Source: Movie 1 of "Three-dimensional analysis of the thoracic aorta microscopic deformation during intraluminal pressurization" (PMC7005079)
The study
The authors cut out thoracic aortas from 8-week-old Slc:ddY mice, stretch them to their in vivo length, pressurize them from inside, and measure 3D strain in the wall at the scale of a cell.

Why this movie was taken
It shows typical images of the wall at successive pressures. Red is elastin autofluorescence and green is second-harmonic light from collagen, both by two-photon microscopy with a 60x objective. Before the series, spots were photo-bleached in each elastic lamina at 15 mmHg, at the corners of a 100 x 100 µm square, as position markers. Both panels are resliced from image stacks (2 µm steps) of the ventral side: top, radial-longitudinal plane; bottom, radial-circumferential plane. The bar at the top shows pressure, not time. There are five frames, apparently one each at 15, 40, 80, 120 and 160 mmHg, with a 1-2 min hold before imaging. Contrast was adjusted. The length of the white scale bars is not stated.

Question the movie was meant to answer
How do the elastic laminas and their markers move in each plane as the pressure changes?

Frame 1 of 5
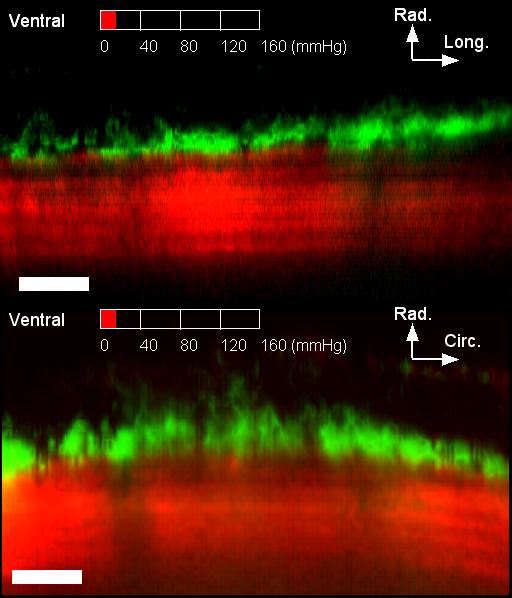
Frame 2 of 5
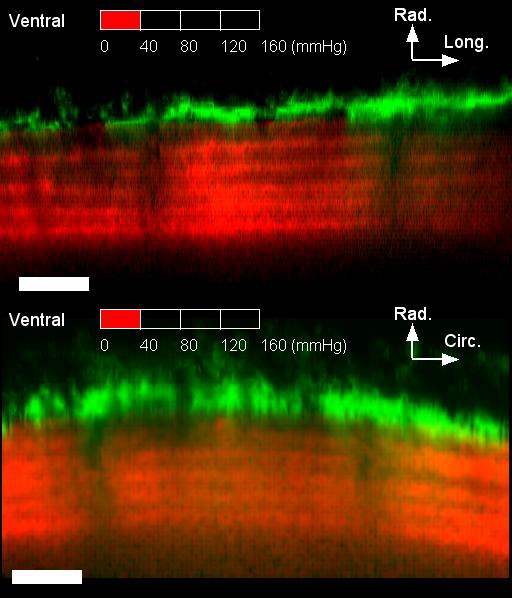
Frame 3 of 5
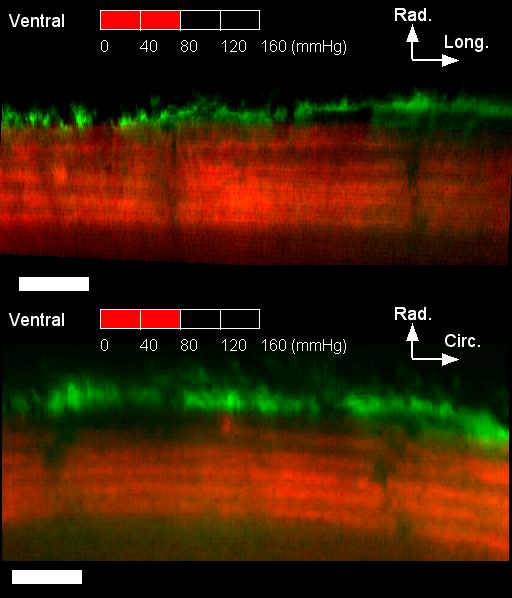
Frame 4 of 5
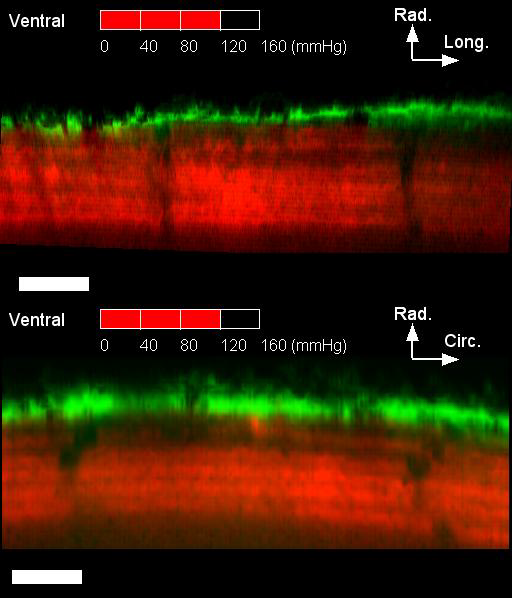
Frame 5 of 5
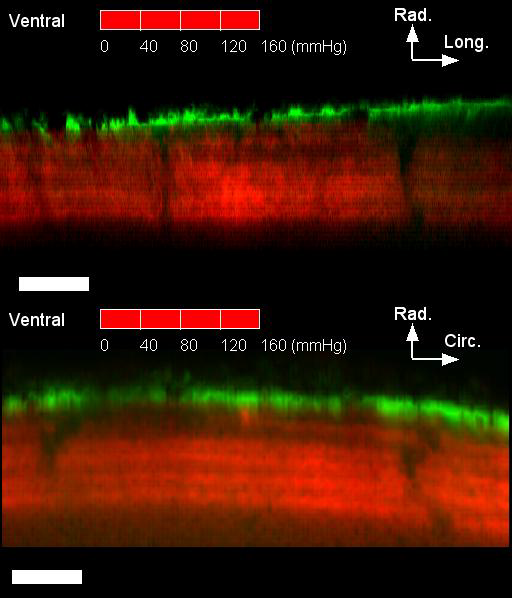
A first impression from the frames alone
Adventitia and outermost media appear to turn together around the vessel relative to the mid-media. Seen: two adventitial landmarks (the left edges of the central and right collagen patches) and the bright outer spot all move the same way relative to the mid-media part of the markers. As rough by-eye fractions of marker spacing, the central patch edge goes from about 0.30 to 0.39, the right patch edge from 0.81 to 0.91, and the spot from 0.46 to 0.54. Most of this occurs by 80 mmHg. The direction matches the step of the outermost marker segments. The patches also separate by about the same factor as the markers (near 1.5). Inference: the collagen stretches circumferentially about as much as the media but also slides by roughly 10 µm over it, with the outermost lamina partly carried along. This extends the lamina-to-lamina shear in the notes across the media-adventitia border. Repeatable vessel drift during a depth scan would also give a graded sideways offset.

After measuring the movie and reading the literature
Outer aortic lamina slips; collagen coat follows unevenly
In one pressurized mouse aorta, the outermost elastic layer slid about 6-12 µm sideways over the middle layers, which the authors already report as layer-to-layer shear, while only 4 of 6 landmarks in the collagen coat clearly followed, so the coat did not visibly turn as one piece.

What cannot be tested comes first: there is one aorta, one slice per pressure and no other movie, so scan direction, neighbouring slices and repeats are out of reach. The cause is therefore inferred.

The question is whether the collagen coat and the outermost elastic lamina turn together around the vessel as pressure rises. I straightened the wall along its border, so curvature and tilt could not imitate sliding, and asked where each landmark should lie if it followed the bleached markers in mid-media.

The outer media did shift. All 3 of 3 landmarks, a bright spot and two outermost marker segments, end 6-12 µm to the right. They still do when 40 mmHg is the reference, which avoids a faint marker in the first frame. This is in the paper: Fig. 2b shows the stepped markers, the text says markers moved differently from lamina to lamina, and Fig. 5b shows shear growing fastest from 40 to 80 mmHg, the step where I see most of it.

The collagen coat is less simple. Of 6 trackable landmarks, 4 shift right by more than the worst error in a test with known injected shifts. The right patch moves about 11 µm, the central patch 3-6 µm, and the patch over the left marker about 0. On the right the coat keeps pace with the outer lamina; on the left it lags by over 20 px. That is not a coat turning as a unit. Its stretch, 1.60, lies within the range the paper gives for the media.

The reference matters. Innermost markers also lie right of mid-media, making a zigzag. Against them, from 40 mmHg, 0 of 6 collagen landmarks lead by more than 5 px at 160 mmHg. Evidence the other way: 2 of 6 lead by 13-15 px at 80-120 mmHg, and the spot leads by 10-16 px throughout. A small net turn is therefore not excluded.

Drift should move everything at one depth equally, and tilt is too small. Slice choice is the serious rival for the collagen part: planes were picked by marker, and along the vessel coat and media agree to 1 µm on average but differ by 3-4.5 µm at single markers.

Carotid work already places longitudinal shear at this border. What remains new is an uneven circumferential offset in one slice, a lead only.

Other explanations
1. Adventitia and outermost media turn together over the rest of the wall (reader). For: outer lamina and right patch agree; held over three pressures; spot and right patch still ahead of the innermost lamina at 80-120 mmHg. Against: 2 of 6 collagen landmarks show no clear shift; on the left, collagen lags the spot-based outer lamina by 22-29 px; 0 of 6 ahead of the innermost markers at 160 mmHg. About 12%.

2. Choice of reslice plane. Slices were selected by marker and projected; oblique bundles cut elsewhere would move sideways. For: mismatch along the vessel is up to 7-11 px (3-4.5 µm) at single markers. Against: mean mismatch about 1 µm; does not explain the spot or markers inside the media. About 18% as the main cause of the collagen part.

3. Drift during the depth scan. Against: it would shift everything at one depth equally, but collagen varies from about 0 to 12 µm; it would have to reverse mid-wall in three scans. About 4%.

4. Tilt or curvature. About 25 px over about 35 px depth needs about 35 degrees; surface slopes are under 13 degrees. About 1%.

5. Bleaching damage. Collagen signal was lost at markers, which may distort the left patch. The authors' before-and-after test found similar normal strains (S8) but did not report shear there.

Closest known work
PMC7005079 (source, opened): nearest. Same sample, same outermost-lamina shear and same pressure step. Left over as new: only the uneven collagen offset, 4 of 6 landmarks in one slice.

PMC9126909 (opened, passages on adventitia and shear): inflated, cleared rat aorta, collagen, elastin and nuclei by layer; cites lamina shear and adventitial collagen reorientation; no adventitia-media sideways offset in the passages read.

PMC5186790 (opened, passages on adventitia and shear): human carotid ultrasound; says most longitudinal shear is believed to lie between media and adventitia. Same interface; longitudinal, pulsatile, in vivo.

PMC11975091 (opening only): residual strains of separated carotid layers; not sliding under pressure.

Nine searches found no measured circumferential media-adventitia offset during inflation; coverage is titles and abstracts of open papers only.

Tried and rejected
First border fit failed, replaced in a check. A single stretch plus shift for collagen hid the left-right difference. My earlier statement that the coat shows no turn relative to the innermost lamina is withdrawn as too strong: from 40 mmHg it holds at 160 mmHg but not for 2 of 6 landmarks, nor the spot, at 80-120 mmHg. My earlier '10% more stretch' for collagen shrinks to about 5% from 40 mmHg. Rejected measurements: right outermost and innermost markers at 15 mmHg; right outermost at 120 mmHg; lamina orientation in four windows; longitudinal registration of frame 5 (correlation 0.59, rival 0.51); collagen landmarks at 75, 150, 180 and beyond 335 px, low or window-dependent. The 365 px landmark, not counted, gave +21 to +34 px.

